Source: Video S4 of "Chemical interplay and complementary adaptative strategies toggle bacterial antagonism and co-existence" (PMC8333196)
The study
The authors grow Pseudomonas chlororaphis PCL1606 (Pcl) and Bacillus amyloliquefaciens FZB42 (Bamy) as neighbouring colonies on agar, and use time-lapse microscopy, mutants, sequencing and metabolomics to study how each affects the other over days.

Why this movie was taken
It pairs wild-type Bamy with FusA T680D, a spontaneous Pcl clone from an earlier co-culture carrying a point mutation in translation elongation factor G, for comparison with pairings using wild-type Pcl. Pairs were routinely spotted 0.7 cm apart on King's B agar. Single panel, greyscale transmitted light (DIC brightfield, 4x), no fluorescent marker; grey level is not a reporter. Each frame is a stitched mosaic, flat-field corrected against a blurred time-zero image. Filmed at 28 °C for 72 h according to the video title; typically one image per 20 min, but the file has many repeated frames and no printed clock. Scale bar probably 2 mm (from the matching figure). Which colony is which is not labelled; another figure places Bamy left and Pcl right.

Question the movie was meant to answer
How do the edges of the two colonies move over time, and what happens where they approach each other?

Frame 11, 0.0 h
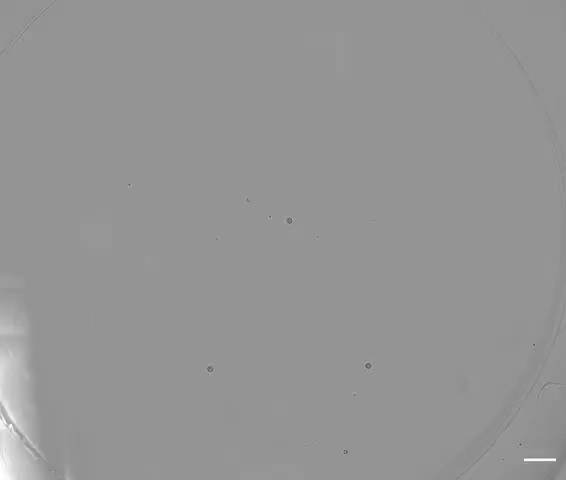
Two bacterial populations share this nutrient agar: *Bacillus amyloliquefaciens*, a Gram-positive, spore-forming biofilm builder, and a *Pseudomonas chlororaphis* clone, a Gram-negative rod. Each colony normally expands as cells divide, with the nutrient-rich rim feeding outward growth, helped by matrix, surfactants and, on suitable surfaces, motility. Both species also secrete diffusible metabolites: *Bacillus* strains like this one are known for lipopeptides and polyketides, and PCL1606 for 2-hexyl-5-propyl resorcinol, hydrogen cyanide and pyrrolnitrin, though not phenazines [PMC6469467]. Neighbours can therefore affect each other before their cells touch.

The *Pseudomonas* clone carries a changed elongation factor G, the GTPase that moves the ribosome along mRNA. Because it arose in co-culture, the mutation may blunt a translation-targeting *Bacillus* antibiotic, perhaps bacillaene, which inhibits bacterial protein synthesis [PMC9769773], though it could also alter growth or secretion. The test is whether the mutant edge holds, advances or yields as the partner approaches.

At present neither population has built a colony dense enough to scatter light: the agar is uniform, with no rim or advancing edge. Freshly spotted cells are probably there as a thin film, but correction against the blurred time-zero image would hide any smooth inoculum. The few small dark spots could be clumps of cells within a drop or debris on the agar, so neither species can be placed yet.

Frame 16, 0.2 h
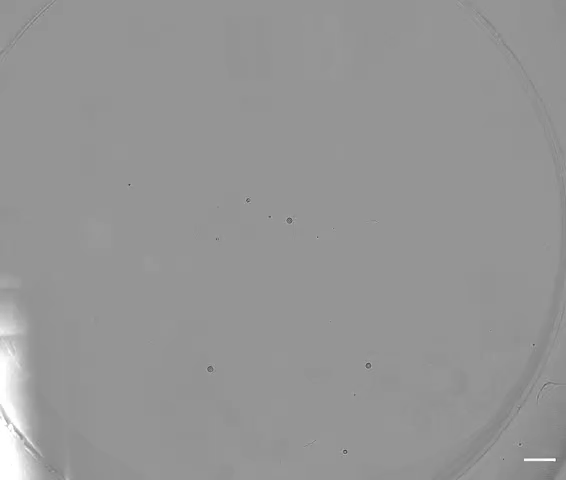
Neither population has visibly changed: the agar between and around the inocula is still uniform, with no rim or front from either species. That is expected over about ten minutes, less than one division for most bacteria at 28 °C. Newly spotted cells usually pass through a lag, adjusting their ribosomes, enzymes and transporters to the new medium before steady division. Both partners are probably in that phase, and a costly elongation factor G change could lengthen it in the *Pseudomonas* clone, but nothing here tests that yet.

The small dark spots keep their size and position, which cannot separate resting cell clumps from debris over so short a time. The brightening at the dish margin follows the plate edge and is probably a change in illumination or flat-field correction, so it should not be read as bacterial growth.

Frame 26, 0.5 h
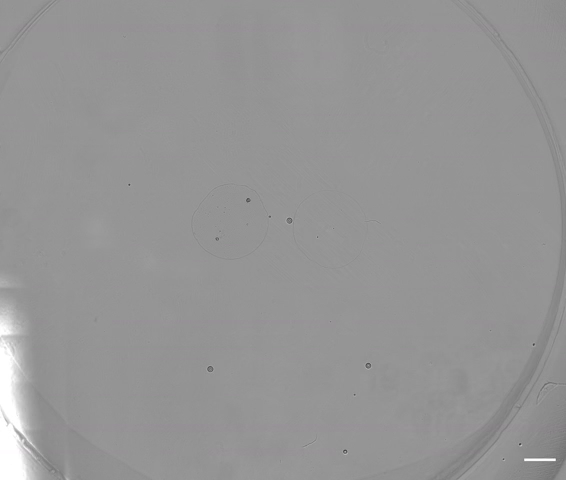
Both inocula can now be located as two round footprints, each about 5 mm across if the bar is 2 mm, with centres roughly 6.5 mm apart, close to the routine spotting distance. By the other figure's layout, the left footprint is probably *Bacillus* and the right one the FusA clone. Only about 1.6 mm of bare agar separates them, a short path for secreted metabolites.

The outlines are probably not growth. They sharpened within about 20 minutes, faster than division could build a rim, and did not move outward once visible. More likely, each drop soaked into the agar and dried, pinning cells and solutes at its edge. That rim would be a starting line for later expansion.

The left outline appeared first and remains clearer, with fine specks inside that may be cell clumps. Drop drying, inoculum density or early matrix could explain this, so it does not show that the mutant is slower. Neither partner has yet visibly responded to the other.

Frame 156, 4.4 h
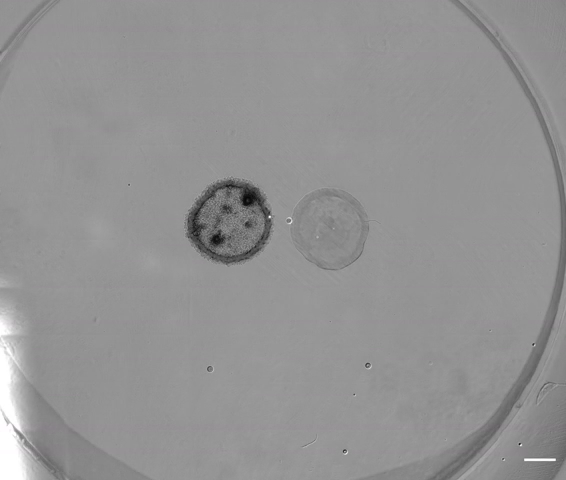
Both populations have left lag and are building colonies, in clearly different ways. The left colony grows into a rough, strongly scattering layer: its rim thickens first and frays into a ragged fringe, the interior turns granular, and the whole colony darkens sharply late in the interval. Chained or clumped cells held in early matrix would produce this, supporting its identity as *Bacillus*. The spots inside its footprint have become spreading dense patches, so they are probably cell clumps seeding growth, unlike the unchanged spots farther out on the agar. The right colony stays smooth and translucent with a broadening rim, as expected of loosely packed *Pseudomonas* rods. Its weaker contrast need not mean slower division by the FusA mutant, since packing and matrix also set scattering.

*Bacillus* has widened from about 5.3 to 6 mm and the clone slightly, from about 5 to 5.3 mm, narrowing the gap to roughly 1.1 mm. Both edges advance into it, with no clear inhibition or contact.

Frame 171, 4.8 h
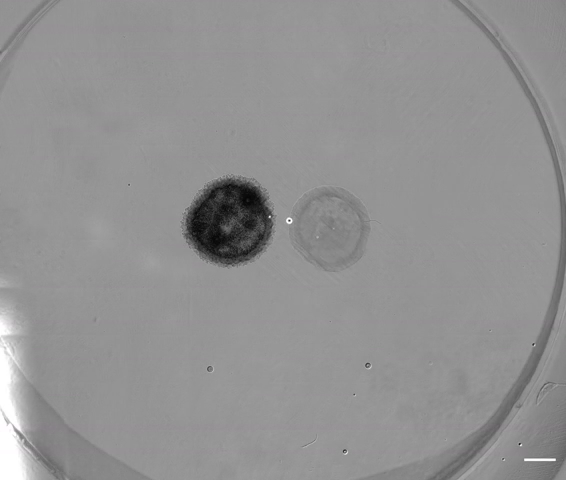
*Bacillus* is filling in its colony interior while still spreading. Dense patches seeded by clumps enlarge and merge with the rim until only the centre and part of the side facing *Pseudomonas* remain lighter. Cells are probably piling into multiple layers, perhaps bound by early matrix. So much darkening in under half an hour is too fast to be read as a matching rise in cell number. Stacking that crosses a scattering threshold is more likely.

Its ragged fringe also moves outward all round, widening the colony from about 6 to 6.4 mm. Roughly 0.2 mm per side in 0.4 h is quick for division alone, so surfactant-aided sliding or motility may contribute, although repeated frames make the rate uncertain.

The FusA clone stays smooth and translucent, widening only slightly with a broader rim. The gap falls to about 0.9 mm, mainly through *Bacillus* advance, and neither facing edge shows clear inhibition.

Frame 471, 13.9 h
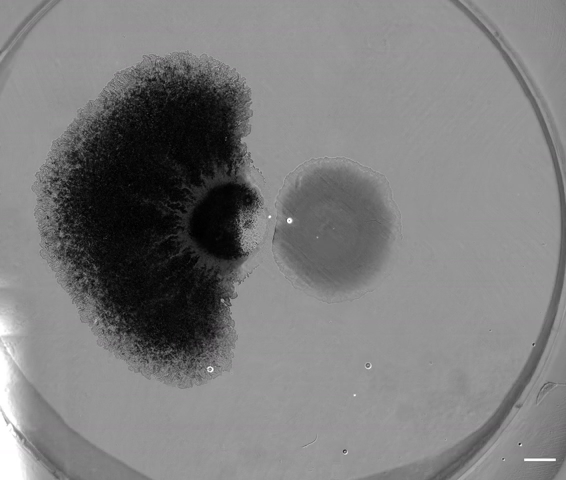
*Bacillus* now migrates almost entirely away from *Pseudomonas*, while its facing side stalls and breaks down. At about 7 h the facing rim begins to clear, with bare agar still separating it from the clone, and the clearing works roughly 2 mm into the colony, leaving a translucent border. Such loss of dense material suggests lysis; dispersal or matrix thinning could contribute. Because the damage starts nearest the clone and before contact, a diffusible inhibitor is likely, perhaps 2-hexyl-5-propyl resorcinol or several products together, though nothing here identifies it.

The free *Bacillus* front accelerates from about 0.5 to 1.0–1.5 mm/h and advances nearly 10 mm, behind thin lobes that later fill in. That pace suggests surfactant-aided swarming or sliding. Its flanks end along nearly straight borders on the clone's side, as if an inhibitory gradient blocks them.

The FusA clone keeps growing into a denser, smooth colony, 8–9 mm across. Its facing edge gains about 1 mm against 2 mm elsewhere, so *Bacillus* metabolites or shared nutrient depletion may still restrain it locally. By about 13 h this edge reaches ground that the *Bacillus* fringe had covered, and a small dark sliver appears there, so cells are probably starting to pile up where they enter it.

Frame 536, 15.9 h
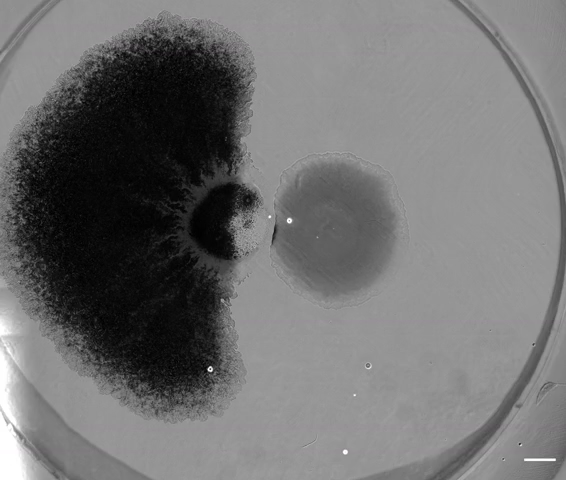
*Bacillus* keeps colonising the agar away from *Pseudomonas*, with its outer front gaining about 2.3–3 mm in 2 h. This pace of 1.2–1.5 mm/h shows that the migrating population has not yet slowed. A thin lobed fringe leads, and the patches behind it merge into a dense layer, as expected if motile cells spread first and then divide and stack, probably with matrix. The leftmost front now reaches the edge of view.

The borders flanking the clone barely move, shifting only about 0.3–0.5 mm near their outer ends, which fits an inhibitory gradient. Clearing within the original colony deepens slowly and leaves granular residue, perhaps resistant clumps, spores or debris from lysis.

The FusA clone still expands, by 0.3–0.5 mm on its free sides and about 0.2 mm or less facing *Bacillus*. A dark crescent thickens on its facing edge, just where the clone has entered the outline once covered by the *Bacillus* fringe. Cells are probably piling up there at a slowed front, although secreted products precipitating could contribute.

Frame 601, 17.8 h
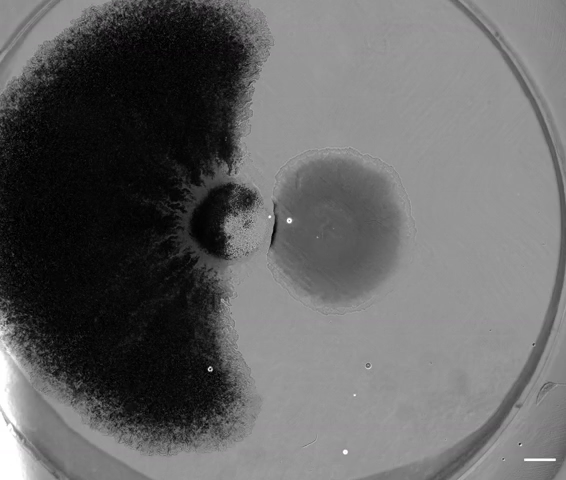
*Bacillus* is beginning to curve around *Pseudomonas* at a distance. The outer ends of its flanking borders now bulge about 1.1 mm toward the clone's side, while the borders nearer the clone barely move. That fits an inhibitor whose effect fades with distance, though nutrient depletion could add to it. The free front still gains about 2 mm, or 1.1 mm/h, with dense growth following the thin fringe. Migration therefore remains vigorous where agar is open, although much of the front has now left view.

Inside the original *Bacillus* colony, clearing moves farther from the clone, and dense areas beside it turn granular. Continuing lysis is likely, but dispersal is not excluded.

The FusA clone gains about 0.3 mm on free sides and only about 0.1 mm facing *Bacillus*. The dark crescent there roughly doubles in length, to about 3 mm, following the facing edge. Cells probably pile up or products precipitate along a confrontation line, where the two margins now nearly or actually touch.

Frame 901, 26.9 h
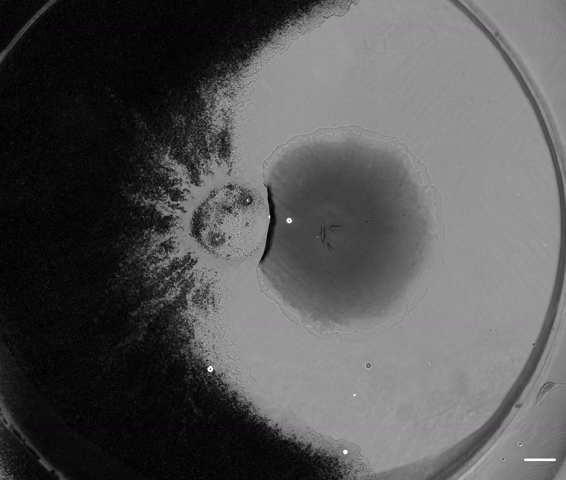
*Bacillus* is losing ground near *Pseudomonas* while still winning it farther away. Its free front fills the visible agar on the far side by about 22 h, and both flanks sweep around the clone, advancing roughly 6–8 mm. The dense border now forms an arc staying at least 5–6 mm from the clone's free edge, as expected of a diffusible inhibitor spreading from that colony.

The inhibitory zone probably widens, because established *Bacillus* layers nearest the clone thin by 2–4 mm, breaking into streaks. The original colony loses most of its dense crescent, mainly after 21 h, leaving granular patches. Lysis is likely, though starvation or dispersal may contribute.

The FusA clone thickens and gains about 2 mm on its far side. Its facing edge creeps only 0.3–0.4 mm, reaching the outline of the original *Bacillus* drop by about 26 h, and becomes concave against it while the dark crescent lengthens to about 5 mm. The mutant front is slowed rather than stopped on this ground, with cells probably piling up behind it. Dark lines near its centre are probably wrinkles or crystals.

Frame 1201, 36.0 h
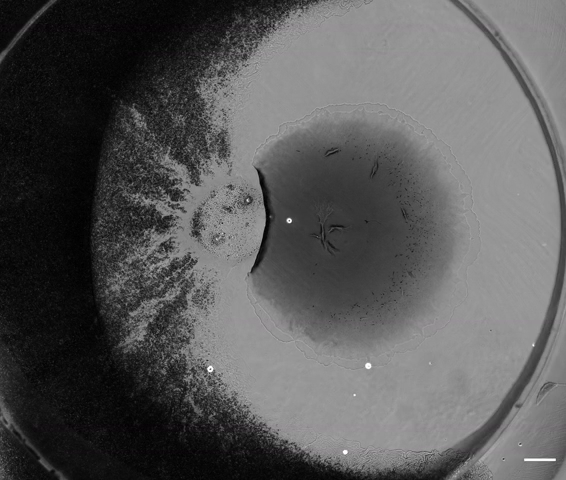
*Bacillus* is now losing dense cover across a broad sector while still spreading where it is farther from *Pseudomonas*. Thinning reaches roughly 11 mm from the clone's facing edge. Its outer limit becomes a smooth arc, roughly concentric with the clone, by about 31.5 h; it then barely moves while the layer inside grows more granular. An inhibitor reaching a threshold there would explain that shape, but so could starvation or sporulation in older *Bacillus* growth. Lysis or dispersal probably removes the bulk, and the original colony also loses most of its remaining dense patches. One flank meanwhile creeps about 7 mm along the dish margin, about 6 mm from the clone.

The FusA clone gains about 2.3 mm on its far side but only about 0.25 mm mid-face, a slow, steady creep over the old *Bacillus* drop. Its corners start curving round that footprint, and as more of its margin enters ground that *Bacillus* had covered, the dark crescent stretches to nearly 7 mm. Residual cells, matrix or conditioned agar probably slow it there. Dark specks and branching bundles multiply inside the clone, the small angular specks favouring secreted crystals, though their composition is unknown and the largest bundles could still be folds.

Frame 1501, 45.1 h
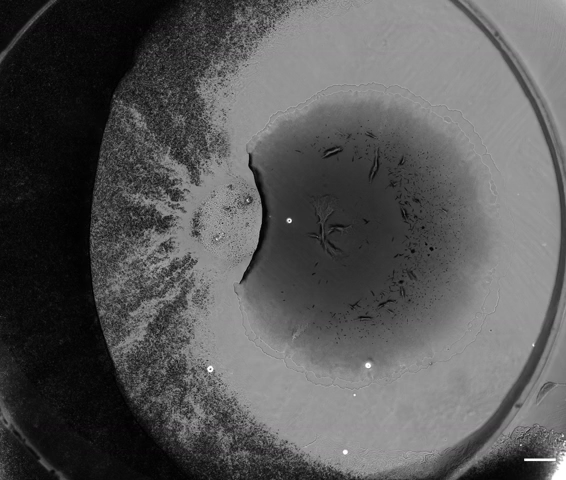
*Bacillus* keeps losing dense cover, now mostly on its flanks. The thinning limit opposite *Pseudomonas* moves 0.2 mm or less, staying about 11 mm from the clone's facing edge, while the thinned sector lengthens several millimetres along both flanks and its border sharpens. That border roughly follows a circle around the clone rather than around the original *Bacillus* spot, and it crosses younger flank growth. This favours an inhibitor threshold set by *Pseudomonas* over age alone, though starvation remains possible. Residue in the original footprint fades further. Beyond the dish rim, growth, probably *Bacillus*, spreads another 5 mm or so.

The FusA clone keeps its pace on open agar, its thin fringe gaining about 2–2.5 mm on the far side against 0.3 mm mid-face. Its corners meet more of the former *Bacillus* border, extending the crescent to about 8.5 mm, so the restraint remains local to ground that *Bacillus* once occupied.

Specks and bundles appear and enlarge in place, mainly in the clone's far half, as expected if a secreted product saturates and crystallises. The central bundle barely changes.

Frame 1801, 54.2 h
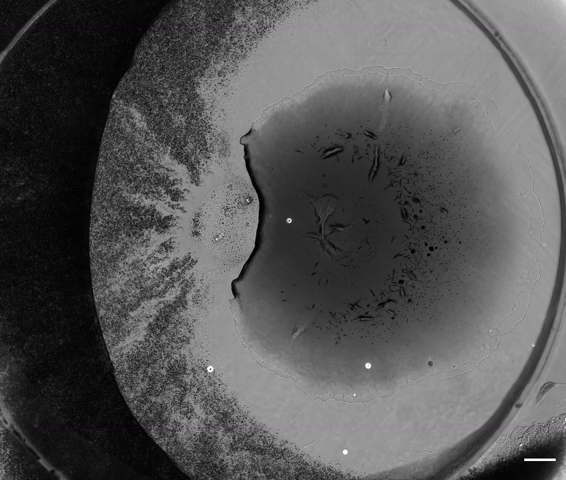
The FusA clone keeps taking open agar while *Bacillus* fails to regain any near it. Its thin lobed fringe on the far side gains about 2–2.3 mm, a nearly constant pace; the denser body follows as cells divide and stack behind it. Sideways gains are nearer 1 mm, and mid-face only about 0.2–0.3 mm. The corners keep reaching more of the former *Bacillus* border, stretching the dark crescent to about 10.5 mm and hooking its ends. Thin fringe turns into a thick edge where it crosses that old border, which suggests that residual cells, matrix or conditioned agar there slows the clone and makes cells pile up.

Opposite the clone, the *Bacillus* thinning limit hardly moves, but thinning extends a few millimetres along both flanks, sharpening the border. A stable inhibitor threshold fits, though starvation remains possible. Beyond the dish rim, probable *Bacillus* growth still spreads, over 1 mm more.

Inside the clone, new specks appear mainly toward its expanding far side while large bundles barely change, consistent with continued crystallisation of a secreted product.

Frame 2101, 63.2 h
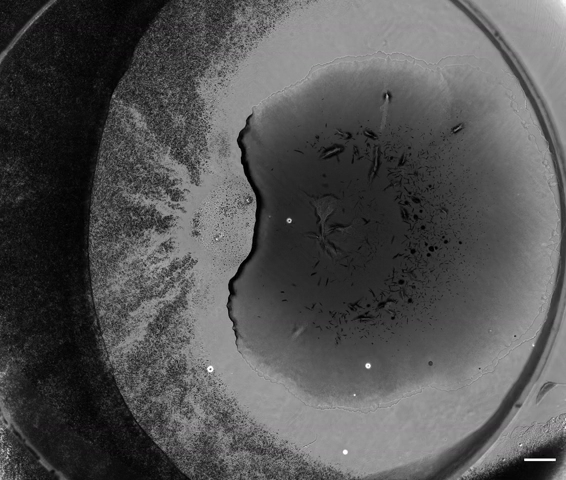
The FusA clone is finishing its takeover of the open agar. Its thin fringe gains about 1 mm on the far side, reaching the dish wall there by about 60 h, while the dense body behind gains 2 mm or more as cells divide and stack. Sideways, where agar remains open, the fringe adds 0.6–0.8 mm.

Mid-face it still creeps forward, by about 0.2 mm, so the *Bacillus* footprint is not an absolute barrier. The dark crescent lengthens from about 11 to 15 mm, more along one flank, where thin fringe becomes a thick edge on reaching the border that *Bacillus* held at about 15–17 h. The crescent therefore marks where the clone enters any ground *Bacillus* once covered, beyond the original drop. Old *Bacillus* residue, conditioned or depleted agar could slow the clone there and make cells pile up.

Opposite the clone, the *Bacillus* thinning border stays essentially fixed and dense growth does not return, which fits lasting inhibition or exhausted nutrients. On one flank, though, a thin band just outside that border begins to lighten, so thinning has not wholly stopped.

Inside the clone, one bundle near the far side enlarges mainly before 59 h, and a few late specks appear toward the rim, so probable crystallisation continues but slows.

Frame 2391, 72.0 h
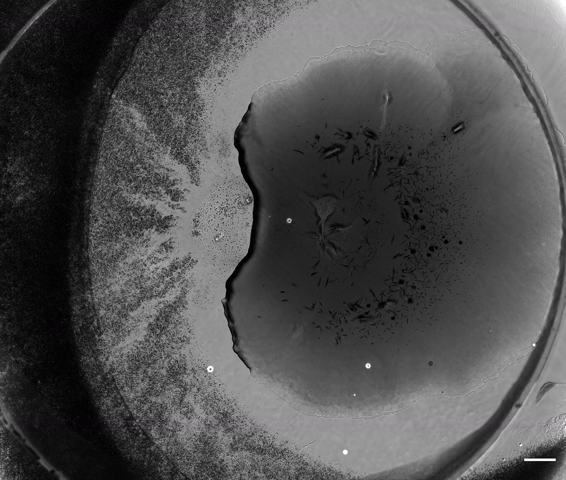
*Bacillus* is losing dense cover again: opposite *Pseudomonas*, a band 1–1.5 mm wide, broader on one flank, gradually turns granular and translucent just outside the long-fixed border. The old border stays as a fine line inside this band, perhaps a ridge of matrix or packed cells, so it did not mark a final limit; the thinning condition has moved past it. More inhibitor could have accumulated, but starvation, sporulation or autolysis of three-day-old cells would also fit; the band's following the old arc cannot separate them.

The FusA clone still spreads on its flanks, by about 0.6–0.7 mm, and part of its fringe now crosses the dish wall. Mid-face it gains 0.1–0.2 mm, while the dark crescent lengthens by about 3 mm, mainly at one end, as cells probably keep piling up where the margin meets the former *Bacillus* border. Probable crystals barely change, suggesting little further growth. The mutant ends in possession of its ground and has crept about 1.2 mm over the old *Bacillus* drop, without overrunning the rest of it.

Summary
Each colony expands by division and surface spreading while secreting metabolites that can affect its neighbour before contact. Both footprints appeared by 0.5 h. By 4.4–4.8 h, the rough colony, probably *Bacillus*, was growing dense, while the FusA clone stayed smooth and translucent. From about 7 h, with bare agar still between them, *Bacillus* thinned on its facing side yet migrated away at 1.0–1.5 mm/h, probably by swarming or sliding. By 26.9 h its flanks curved around the clone at a distance, as expected if a diffusible *Pseudomonas* inhibitor weakens away from its source. Established *Bacillus* growth then thinned out to about 11 mm from the clone. Lysis is likely, but starvation, sporulation or dispersal could contribute. That limit held opposite the clone from about 31.5 h to 63 h, when thinning was already passing it on one flank, and was crossed broadly by 72 h. The clone spread mainly away from *Bacillus*, reached the far wall by about 60 h, and formed a dark ridge wherever it entered ground *Bacillus* had once covered.

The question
The movie answers the edge question clearly but the mechanism only partly. Both facing edges first advance (4.4 h). *Bacillus* then stalls and clears while its free front runs outward, so its dense margin retreats from the clone. After 4.4 h, the clone gains about 13 mm on its far side but only about 2.6 mm mid-face, forming a concave edge. It reaches the outline of the former *Bacillus* fringe at about 13 h, then creeps on at roughly 0.03 mm/h, covering about 1.2 mm of the original *Bacillus* drop by 72 h. In the study's wild-type pair (another movie), *Bacillus* also clears on its facing side and along an arc, but the *Pseudomonas* facing edge stops near the former *Bacillus* fringe and does not measurably advance from 40 to 137 h. The contrast fits a mutation that lets the clone tolerate a *Bacillus* product, but it rests on one pair each with different starting shapes. Colony identities rest on layout and texture.

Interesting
1. The dark ridge starts where the clone meets the earlier *Bacillus* outline, flanks included, and then moves inward slowly. Residual matrix, cell debris or conditioned agar may slow cells and make them pile up. *Bacillus subtilis* matrix blocks wild-type PCL1606 from entering its colony [PMC6478825], so matrix is a good candidate. The position is clear; the cause is not. Test it with matrix-deficient *Bacillus*, cell-free conditioned agar and height profiles across labelled colonies.

2. *Bacillus* thins behind an arc following the clone, and a second band thins beyond it by 72.0 h, leaving a fine line. Another movie, apparently with a non-antagonistic *Pseudomonas* mutant, shows thin streaks but neither facing-side clearing nor such an arc, which favours a secreted inhibitor over age alone. Autolysis or sporulation may still carry it out. Map viability, spores and metabolites across the arc, and vary spotting distance.

3. Specks and branching bundles accumulate inside the clone, mostly in its far half, and level off by about 60 h. The small angular specks suggest crystals of a secreted product; the large bundles could be folds. Phenazines are unlikely, since PCL1606 does not make them [PMC6469467]. Similar structures appear in the study's movie with a *Bacillus* variant, so the FusA change is probably not required. Use polarised light, Raman or imaging mass spectrometry, and grow the clone alone to test whether *Bacillus* affects their placement.

